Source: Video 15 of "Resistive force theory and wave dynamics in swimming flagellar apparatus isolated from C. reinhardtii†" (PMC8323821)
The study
The authors isolate the flagellar apparatus (two flagella joined at their basal bodies, without the cell body) from a wall-less strain of the green alga Chlamydomonas reinhardtii (SAG 83.81), reactivate it with ATP, and analyse flagellar waveforms, the phases of the two flagella and the movement of the whole apparatus.

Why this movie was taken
It is a further example of an apparatus free to move near the glass surface, used for phase analysis. Single panel, phase contrast, no fluorescent marker. The apparatus is in a casein-blocked flow chamber 100 µm deep. The paper recorded at up to 1000 frames per second; the printed clock runs from 0 to 4256 ms, and many frames in this file are repeats. Scale bar 5 µm; each flagellum is about 10 µm long. The paper does not identify other objects in the field.

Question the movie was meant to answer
How do the two flagella beat relative to each other over time, and how does the apparatus move?

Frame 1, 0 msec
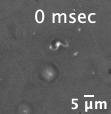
The system is the swimming machinery of Chlamydomonas without its cell: two flagella still joined through their basal bodies. In each axoneme, dynein motors use ATP to slide neighbouring microtubule doublets, and structural links turn that sliding into bends, which normally travel from base to tip. In intact cells the two flagella usually beat in a near-synchronous breaststroke, with fibres linking the basal bodies mechanically. Here the membrane barrier and cellular supply are gone, so added ATP powers the motors. With no cell body to drag along, each beat should also shift and rotate the shared base, so the flagella can influence each other through that motion, the basal link and the surrounding fluid. The experiment asks what phase relation they keep and how it moves the apparatus.

At time zero the apparatus is strongly bent. Two slender flagella leave a bright central spot, probably the basal body region, in roughly opposite directions, and both bow toward the same side, the left one more deeply. The traceable lengths look shorter than 10 µm, so the distal parts are probably faint or out of focus. The curvature fits active bending, but one frame cannot establish beating, phase or swimming direction. The rounded bodies nearby are unidentified, possibly cell bodies or remnants.

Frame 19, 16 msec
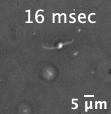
The apparatus is beating: both flagella unfold and then swing to the same side together, so over this stretch they work nearly in phase, like a breaststroke. Up to 8 ms the deep curves open as the bend moves outward, most clearly in the initially shallower flagellum, where it reaches the tip. The other still carries a broad bend midway, so it may lag slightly. This resembles the end of a recovery stroke, with the region of active dynein sliding probably shifting distally.

By 16 ms the straighter flagella have swept toward the side they were concave to, as in an effective stroke. The base shifts about 1 µm, mostly after 8 ms, partly opposite to the sweep. That fits viscous force balance: extended flagella push fluid one way and the light base moves the other. The deeper-bent flagellum now spans nearly 9 µm, so folding contributed to its earlier short appearance. Less than a clear full cycle is visible, so frequency and lasting synchrony remain open.

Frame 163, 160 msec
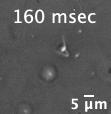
The two flagella do not hold their initial synchrony: they curl together by 40 ms and extend together near 56 ms, then fall into different parts of their cycles. At 88 ms one is only slightly hooked while its partner is tightly curled, and at 160 ms one is extended while the other folds back sharply. The tightly folding flagellum closes near 36, 80, 120 and 160 ms, about every 43 ms (roughly 23 Hz), whereas its partner hooks near 40, 72, 108 and 144 ms, about every 34 ms (roughly 29 Hz). Each axoneme therefore probably keeps its own dynein-driven rhythm, with coupling through the basal link and fluid too weak here to hold the phase. Several successive beats at different spacing favour unequal frequencies over a single phase slip, although four beats give only approximate rates.

The base recoils by about 3 µm. It moves opposite to the joint sweep by 64 ms, then back with recovery by 88 ms, as viscous force balance predicts for so light a base. Averaged over beats it moves only about 2 µm, and nearby particles drift 0.6–1 µm. The pair has also turned counterclockwise by roughly a quarter circle, probably because unequal strokes leave a net torque.

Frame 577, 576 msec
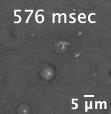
The apparatus is still beating, but it rolls so that its bends tilt out of the focal plane, and then its long axis swings clockwise. At 232 ms both flagella lie almost in line on opposite sides of the base, each about 7–8 µm long. By 304 ms both look shorter, about 5 µm. At 368 ms one reaches about 9 µm while the other ends in a bright spot about 4 µm from the base. Axonemes do not shrink, so bending and foreshortening must account for this; bright spots probably mark segments pointing along the viewing axis. The lower flagellum shortens about every 45–50 ms and the upper about every 33 ms, so the two rhythms still differ in this view.

The long axis stays upright until about 450 ms. The upper flagellum then swings toward the right, through most of a quarter turn by 576 ms, while its partner fades out of focus. Its hook now opens to the opposite side from that seen at 120–160 ms, so the pair has probably rolled over and is being seen from its other face. The same sense of rotation would then look reversed. Slightly non-planar beating could supply the rolling torque. The beat-averaged base moves up to about 2 µm away and ends about 1 µm from its start.

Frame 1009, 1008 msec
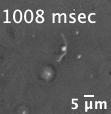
The apparatus rolls back toward the focal plane, still beating, and then turns about a quarter circle within it. At 648 ms one flagellum ends in a dark spot, probably a segment pointing out of focus. By 720 ms the two lie almost in line, with 6–8 µm visible on each side. The pair then turns counterclockwise, mostly between 850 and 1008 ms. The side toward which both flagella curve turns with it, so this is rotation of the whole linked pair rather than just a change of bending. It repeats the turn seen in the first 160 ms, about 0.85 s later and in a similar pose, as a steadily rotating body would.

At 936 ms one flagellum loops tightly while its partner is much less bent, yet by 1008 ms they form a nearly mirror-like pair. With tilt now less troublesome, the rates can be read: the left, later lower, flagellum folds near 804, 848, 892, 936 and 984 ms, about every 45 ms (22 Hz), and its partner hooks about every 34 ms (29 Hz). They pass through matching poses without locking. The base drifts about 2 µm and returns, so it ends near its start although it travels; particles drift 0.3–1.5 µm.

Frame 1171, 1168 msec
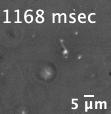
The apparatus keeps beating but rolls again, this time about the long axis of the pair, so its bends now point largely toward or away from the viewer. At 1032 ms the beat was still readable: one flagellum looped back to the base while its partner stayed almost straight, another clear mismatch in phase just after the mirror-like pose. The looped flagellum folds near 1028, 1072 and 1116 ms, keeping its rhythm near 22–23 Hz; its extended shape with a distal hook at 1088 ms belongs to the following beat and fits a bend nearing the tip.

At 1144 ms both axonemes lie nearly in line and almost full length, about 8 and 10 µm; 24 ms later only about 5–6 and 3 µm show. Bending mainly along the viewing axis would explain this. Both extending, then both shortening, could suggest synchrony, but rhythms this unequal also coincide briefly as they pass each other. The same roll followed the first in-plane turn, about 0.85 s earlier, so it looks like part of a regular rotation rather than a random tumble. The base shifts under 2 µm, partly stroke recoil, since it was near its 1008 ms position at 1144 ms.

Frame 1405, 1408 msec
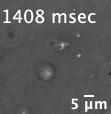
The apparatus rotates in three dimensions: it stays largely out of the focal plane while its long axis swings clockwise by about a quarter turn. At 1208 ms both axonemes extend nearly in line, about 5 µm visible on each side. From 1288 ms the better-focused upper axoneme hooks to the right and swings over, pointing right by about 1360 ms, while its partner shows only as dark spots, probably segments out of focus on the opposite side. By 1408 ms roughly 3 µm shows on either side of a bright centre.

This swing repeats the one at 480–576 ms, about 0.8–0.85 s later, with a similar pose and the hook again opening to the side opposite that of the counterclockwise phase. A repeat this close argues against passive tumbling. It fits a pair turning steadily about a fixed axis between its two resting orientations: near-side turning would look counterclockwise and far-side turning clockwise, without reversed torque. Probably slightly non-planar beating drives it. In intact Chlamydomonas, a non-planar beat rolls the cell at 1–2 Hz (PMC7617974).

The readable axoneme's changing shape shows continued beating; its partner's phase is unreadable. The bright centre moves about 3 µm averaged over beats, while particles drift at most 1.5 µm, so the apparatus probably propels itself along this turn.

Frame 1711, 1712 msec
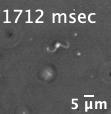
The apparatus rolls back toward the focal plane while still beating, mainly by turning about the long axis of the pair, whose direction changes little. At 1456 ms both axonemes lie nearly in line, about 6–7 µm visible on each side of the bright centre, which supports reading that centre as the base. The left one still ends in a dark spot at 1504 ms, probably a tip out of focus. From 1600 ms true curves reappear, so bending is again largely in view. The return follows the previous one, at 640–800 ms, by about 0.85 s, another stage of the same regular rotation.

The phase relation keeps changing. At 1608 ms both flagella hook toward the same side; at 1656 ms one is straight at about 8 µm while its partner is deeply looped; by 1712 ms both curve to the same side again. The left one folds near 1608, 1656 and 1704 ms, about every 48 ms, while the right hooks near 1608, 1644, 1680 and 1712 ms, about every 35 ms. Weak coupling between unequal rhythms explains this better than a steady phase offset.

The base moves about 2–3 µm and ends about 2 µm away. A neighbouring particle drifts 1.4 µm partly the same way, but another goes elsewhere, so some of this is self-propulsion along a returning path.

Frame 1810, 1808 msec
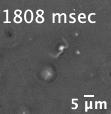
The two flagella clearly run at different rates, which explains why their phase keeps changing. The left one closes its fold near 1704, 1748 and 1794 ms, about every 45 ms (roughly 22 Hz). Its partner hooks near 1712, 1746, 1780 and 1812 ms, about every 34 ms (roughly 29–30 Hz). They start hooked together, are out of step from 1760 to 1792 ms, and both bend again at 1808 ms, but not in the same pose: the left flagellum's bend lies farther out than at 1712 ms. About three beats pass in one for every four in the other, so a full slip should take about 140 ms, and this interval covers only part of one. Steady drift favours unequal frequencies over an isolated slip.

In other work, the trans axoneme of reactivated Chlamydomonas models beats about 30–40% faster than the cis (PMC3973360). The ratio here, about 1.3, fits, but neither flagellum can be identified by its own markers.

Between 1712 and 1808 ms the pair turns counterclockwise by about 40°, its third such turn at intervals near 0.85 s. Averaged over beats, the base moves about 1.3 µm toward its convex side, while particles drift under 1 µm and not along with it, so this is probably propulsion at roughly 14 µm/s.

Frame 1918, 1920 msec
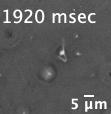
The two flagella continue at unequal rates and drift through another round of phase. The lower one, previously the left, folds near 1836, 1878 and 1922 ms, about every 43 ms (roughly 23 Hz), and is extended with a distal hook at 1848 and nearly straight at 1896 ms. Its partner hooks near 1816, 1848, 1880 and 1912 ms, about every 32–33 ms (roughly 30 Hz). They are opposed at 1848 ms, curl together at 1880 ms, extend together at 1896 ms and disagree again by 1920 ms. With about three beats against four, such coincidences come and go without the rhythms locking.

The slower axoneme shows its bend travelling: from about 3 µm beyond the base at 1864 ms to 6 µm at 1880 ms and the tip by 1896 ms, consistent with dynein activity switching progressively outward.

The base moves 1–1.5 µm toward the folded flagellum whenever its partner is extended, then returns, probably because the extended one carries more drag. The pair turns about 40° farther counterclockwise, until its long axis is upright. Net displacement, about 2 µm, is partly shared with drifting particles.

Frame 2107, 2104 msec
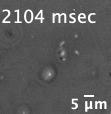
The apparatus rolls again about the long axis of the pair, as it did after each earlier in-plane turn, so both flagella keep beating but bend increasingly along the viewing axis. At 1920 ms the lower axoneme's fold is still plain in profile. By 1984 ms both lie nearly in line, about 7–8 µm each, and at 2104 ms they break into short segments with bright and dark spots, as expected where bends leave focus.

Beating still shows as changes in visible length. The lower axoneme spans about 4 µm at 2016 ms while its partner spans more; by 2040 ms they have swapped, at nearly 10 and 4 µm. Tilt alone would hardly reverse them so fast. The lower one is shortest near 1964, 2012, 2060 and 2104 ms, about every 47 ms, and the upper near 1976, 2008, 2040 and 2080 ms, about every 34 ms, so their rhythms still differ.

The base shifts about 1.5 µm toward the shortened lower flagellum by 2016 ms, then 2 µm toward the shortened upper one by 2040 ms, supporting the drag-imbalance explanation. It ends within 1 µm of its start, at one end of its excursion, and the counterclockwise turning has paused.

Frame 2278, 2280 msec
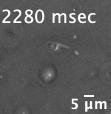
The apparatus keeps beating while its long axis swings clockwise by roughly a quarter turn, the third swing of this kind in the movie after those at 480–640 and 1290–1370 ms. At 2136 ms the upper axoneme is in focus and the lower is a faint extended line, so the pair is tilted, with one flagellum nearer the focal plane. The upper one hooks near 2148, 2184, 2220 and 2252 ms, about every 34 ms, while its partner shows mainly as spots on the opposite side. Its distal part looks longer at 2280 than at 2224 ms, but those poses belong to successive beats, not one slow stroke.

The hook again opens to the side opposite that of the counterclockwise phase, so the pair has rolled over and is seen from its other face. A constant rotation would then look reversed, and the regular return of the same swing makes that more likely than reversed stroke torque or passive tumbling.

The bright centre ends about 4 µm away, or 2.5 µm averaged over beats, whereas particles drift under 1 µm. It moves back along the line it travelled outward at 1712–1920 ms, so the apparatus is propelling itself around a small loop. Relative phase is unreadable.

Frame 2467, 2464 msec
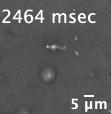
The apparatus rolls until its beat plane is nearly edge-on, while both axonemes keep beating. The sharp bend near the base of the right axoneme is progressively less visible after 2320 ms. By 2400 ms the pair is almost collinear, about 8 µm to the left and 7 µm to the right of a bright centre, which supports reading that centre as the base.

By 2464 ms the left axoneme spans only about 3 µm and ends in a bright spot, whereas its partner still spans about 6 µm with a shallow wave. Tilting a straight, rigid pair would shorten both sides similarly, so the left one has probably bent along the viewing axis, at a different phase. Its bright and dark spots fit segments leaving focus, and its shortening near 2312, 2360, 2412 and 2460 ms, about every 48–50 ms, shows the slower rhythm continuing out of plane.

The base shifts nearly 2 µm toward the shortening axoneme after 2400 ms, again consistent with unequal drag. Net displacement is about 2 µm, and the long axis barely turns after about 2340 ms: the clockwise swing is over and the pair now rolls about its own length, as it did at 640–720 and 1400–1500 ms.

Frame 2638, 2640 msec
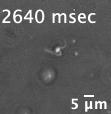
The apparatus rolls back toward the focal plane, about the long axis of the pair, and its beating is readable again. The left axoneme goes from about 3 to 9 µm visible length by 2496 ms, supporting the view that it was bent along the viewing axis. In-plane bends then appear: both flagella curve to the same side at 2552 ms.

The pair is broadly extended at 2576 ms, but at 2608 ms the left axoneme is coiled in a loop about 4 µm across beside the base while its partner shows only a distal hook. By 2640 ms the left one has a tight proximal curl with an extended distal part, and its partner hooks strongly. The left one folds near 2560 and 2604 ms and starts again at 2640 ms, about every 44 ms, while its partner hooks near 2560, 2598 and 2632 ms, about every 35 ms. The phases therefore drift for the same reason as before.

The base moves over 1 µm toward the coiled flagellum at 2608 ms, then about 2.5 µm back, again fitting unequal drag. Averaged over beats it moves about 1.7 µm toward the convex side, as in the earlier in-plane phases; one particle drifts as far but in another direction, so this is probably self-propulsion.

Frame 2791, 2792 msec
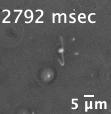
The apparatus stays largely in the focal plane and turns counterclockwise by roughly 60° as both flagella beat, the fourth such turn and again about 0.85 s after the last. The hooks that opened toward one side of the pair at 2640 ms have turned with it by 2792 ms, so this is mainly in-plane rotation. Its regular return after each roll fits one steady rotation seen from its near side.

The slower axoneme, formerly on the left and now lower, alternates between a tight proximal fold (near 2650, 2694, 2736 and 2780 ms) and a longer proximal shaft with a more distal hook. The spacing, about 43–44 ms, gives roughly 23 Hz. Its partner hooks near 2632, 2666, 2700, 2736 and 2768 ms, about every 34 ms (roughly 29 Hz): it is straight at 2688 ms while the slower one folds, and straight again at 2792 ms. The two rhythms remain unlocked, at nearly the ratio found earlier.

The base recoils by about 1–1.5 µm toward the folded axoneme at 2688 ms and back as it extends, again fitting unequal drag. Averaged over beats it moves about 2 µm toward the convex side, against 0.1–1 µm for particles, so the beating propels as well as reorients the pair.

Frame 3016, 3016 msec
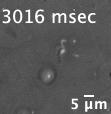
The apparatus rolls out of its beat plane and then tilts end to end, so the two flagella lie at different depths as they keep beating. At 2832 ms the lower axoneme is still folded in profile, but by 2864 ms only about 4–5 µm shows on each side of the base, broken into spots, as expected when bends point along the viewing axis. From 2944 ms the upper axoneme is again readable, while its partner is a faint line about 8 µm long, out of focus, and only about 5 µm at 3016 ms.

The upper hook now opens to the opposite side from the hook at 2800 ms, so the pair has probably rolled past edge-on and the sense of any later rotation should appear reversed, as in the earlier rounds. Its similar hooks at 2944, 2976 and 3016 ms do not mean stalling: it straightens and hooks again between them, about every 34–36 ms. Its partner's phase is unreadable. The base ends about 1 µm away, no more than the particles drift, and the long axis barely turns: this is the turning point of the base's excursion, where the visible movement reverses.

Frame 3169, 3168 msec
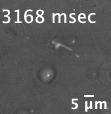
The apparatus keeps beating as its visible axoneme swings from nearly upright to pointing right and slightly down, roughly 100° clockwise. The partner stays out of focus, so the pair is still tilted end to end. This is the fourth clockwise swing, and it follows the last by about 0.85 s, like the others. Passive tumbling would hardly repeat so regularly; a steady rotation seen from the far side fits better than a reversal of stroke torque.

The readable axoneme is sharply bent at 3064 ms, forms a smooth arc about 7 µm across at 3120 ms and is almost straight by 3168 ms. These are poses from different beats, since its bend re-forms several times between them, about every 34 ms. The partner shows only as shifting bright and dark segments beside the centre, so relative phase remains unreadable.

The bright centre moves nearly 4 µm, or 2.3 µm averaged over beats, while particles shift only about 0.5 µm, favouring self-propulsion back along its outward line. However, the final straight line extends past this centre to a spot, about 10 µm in all, so the centre could be a folded partner rather than the base.

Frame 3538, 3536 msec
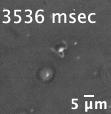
The tilted apparatus levels out and then rolls its beat plane back into view, with both axonemes beating again in profile. The left axoneme, foreshortened at 3168 ms, spans about 7 µm at 3232 ms and nearly 9 µm at 3288 ms. Two opposite arms now meet at the bright centre, so it was probably the base, resolving the doubt in my last note.

Once bending is in view, the phase relation again varies. Both flagella hook to the same side in a near mirror image at 3352 ms. At 3416 ms the left is deeply curved while its partner is extended; by 3536 ms the left has curled into a small proximal loop as its partner hooks. The left one folds near 3358, 3406, 3452, 3494 and 3538 ms, about every 45 ms (22 Hz), and its partner hooks about every 35 ms (28–29 Hz), so the unlocked rhythms persist at the rates seen earlier.

The pair turns counterclockwise by about 60°, mostly after 3440 ms, the fifth such turn at the same interval. After 3352 ms the base moves about 3 µm, mainly toward the convex side, while particles drift about 1 µm or less, suggesting modest self-propulsion.

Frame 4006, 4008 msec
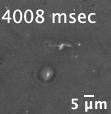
The apparatus rolls again through its edge-on view and then tilts end to end, so its direction of turning again appears to reverse as the axonemes keep beating. At 3616 ms the upper axoneme is nearly straight while its partner is kinked, so their phases still differ. By 3696 ms the pair is almost collinear, about 7–8 µm on each side of the base, after a counterclockwise turn. At 3768 ms only three spots about 3–4 µm apart remain, as expected if bends point along the viewing axis.

The upper hook then opens right at 3848 ms, whereas the corresponding hook opened left at 3536 ms, so the pair has rolled over. This axoneme swings clockwise by roughly 90° by 4008 ms while its partner fades out of focus. The sequence repeats 2832–3168 ms about 0.85 s later, and it is the fifth swing of this kind: a steady turn about one fixed axis explains it without any reversal of stroke torque.

The readable axoneme hooks about every 34 ms throughout. The bright centre ends about 1.5–2 µm from its start, which is no more than particle drift, but on the way it goes out and comes back, as in each earlier rotation. The partner's phase is unreadable.

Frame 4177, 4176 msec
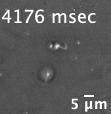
The tilted apparatus levels out and then rolls about its own long axis, with both flagella still beating. The left axoneme, faint and out of focus at 4008 ms, joins its partner nearly in line by 4064 ms, about 9 µm visible on each side of the base. It spans only 4–5 µm at 4032 and 4088 ms while its partner stays near 8 µm, so it is probably bending along the viewing axis at a different phase; rigid tilt would shorten both sides. It is shortest near 4024, 4072, 4126 and 4176 ms, about every 50 ms, so the slower rhythm continues even while its bends point out of plane.

By 4144 ms the right axoneme has a clear hook while its partner is extended; by 4176 ms the left has shortened to about 3 µm. The hook now opens opposite to its sense at 3848 ms, so the pair has rolled over again. In-plane turning has nearly stopped, as in each earlier return to the focal plane.

The base shifts about 1–2 µm toward whichever axoneme is shortened, again fitting unequal drag. Net displacement is about 2 µm, or 1 µm averaged over beats, against particle drift of up to 0.9 µm.

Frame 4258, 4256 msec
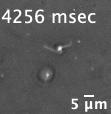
The apparatus rolls its beat plane back into view, and the final strokes again show two flagella with unlocked rhythms. They form a nearly mirror-like arc at 4200 ms, but by 4240 ms the left axoneme is extended while its partner is sharply bent. The left one begins a proximal fold near 4168, 4212 and 4256 ms, about every 44 ms (roughly 23 Hz); between folds its bend travels outward, as expected if dynein activity switches progressively along the axoneme. The right one hooks near 4176, 4210 and 4245 ms, about every 35 ms (roughly 29 Hz), and is extended again at 4256 ms, more than one beat after its 4210 ms hook. Following the pair through each rotation, the left one is the slower flagellum seen from the start.

The base moves about 1 µm toward the convex side by 4200 ms and again by 4240 ms, opposite to the flagellar sweep, and partly returns between. It ends about 1–1.5 µm away; particles drift under 1 µm. The pose and position closely resemble those at the start, five rotations earlier: the shifting phases and unequal drag drive recoil and a repeating three-dimensional loop, with little net advance.

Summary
The isolated apparatus is two axonemes joined at their basal bodies and powered by added ATP. Dynein-driven sliding is converted into bends, seen moving outward at 0–16 ms and along the slower axoneme at 1864–1896 ms. The flagella began nearly in phase, but kept different rates throughout: one beat at about 22 Hz and its partner at about 29 Hz, so they slipped past each other about every 140 ms, through mirror-like and mismatched poses, whenever bending was in view.

The whole pair also turned steadily in three dimensions, five times in 4256 ms, about 850 ms per turn (1.2 Hz). In each turn it swung counterclockwise with the beat in view, rolled through edge-on, swung back clockwise with its hooks opening to the other side, and rolled back. Without a cell body to drag, the base recoiled by 1–3 µm within strokes, often toward the more folded flagellum. Averaged over strokes it moved out and back about 4 µm once per turn, as expected for a small circle or tight helix seen nearly edge-on. It drifted only about 1–1.5 µm from turn to turn. The apparatus therefore swam, but along a path that nearly closed on itself.

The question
The flagella do not hold a fixed phase: they sweep together at 0–16 ms, oppose each other at 88 ms, look mirror-like at 1008 ms and mismatch again at 1032 ms. Fold-to-fold intervals of about 43–48 ms in one and 33–35 ms in the other recur in every in-plane stretch (0–230, 800–1130, 1600–1960, 2550–2830, 3340–3660 and 4170–4256 ms), about three beats against four. Base recoil also contains two rates; another apparatus from this study, with one beating and one nearly still flagellum, showed only one. No lasting lock is visible, though phase is hard to read for part of each turn. Movement is a regular three-dimensional rotation with the base travelling a small loop, which nearby particles do not share. Such out-of-plane turning would also suit the paper's example of an apparatus tumbling in 3D, so the match to Video 15 remains uncertain.

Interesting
1. The two rates differ by about 1.3-fold and stay with the same flagella through five turns. In reactivated cell models the trans flagellum beats about 30–40% faster than the cis (PMC3973360), so a lasting cis–trans difference in dynein regulation could explain this. Confidence is high that rates differ, low on identity. Marking one basal body, across calcium levels, would test it.

2. The apparent reversals of turning fit one constant rotation about an axis lying roughly in the image plane, seen alternately from its near and far side. In intact Chlamydomonas, a persistent non-planar beat rolls the cell at 1–2 Hz (PMC7617974); a similar rate here suggests that the flagella alone may generate the roll. Confidence is high that the motion is periodic, moderate on the geometry, low on cause, and its handedness cannot be read from one focal plane. Holographic imaging would test it, with ATP-depleted apparatus as a control for passive tumbling.

3. The base often moved toward the folded flagellum (1920, 2688, 4088 ms). Unequal drag could explain this, and base motion might in turn alter each beat. Confidence is moderate for the recoil, low for feedback. Resistive force calculations from tracked shapes, and comparison with clamped apparatus, would test both.

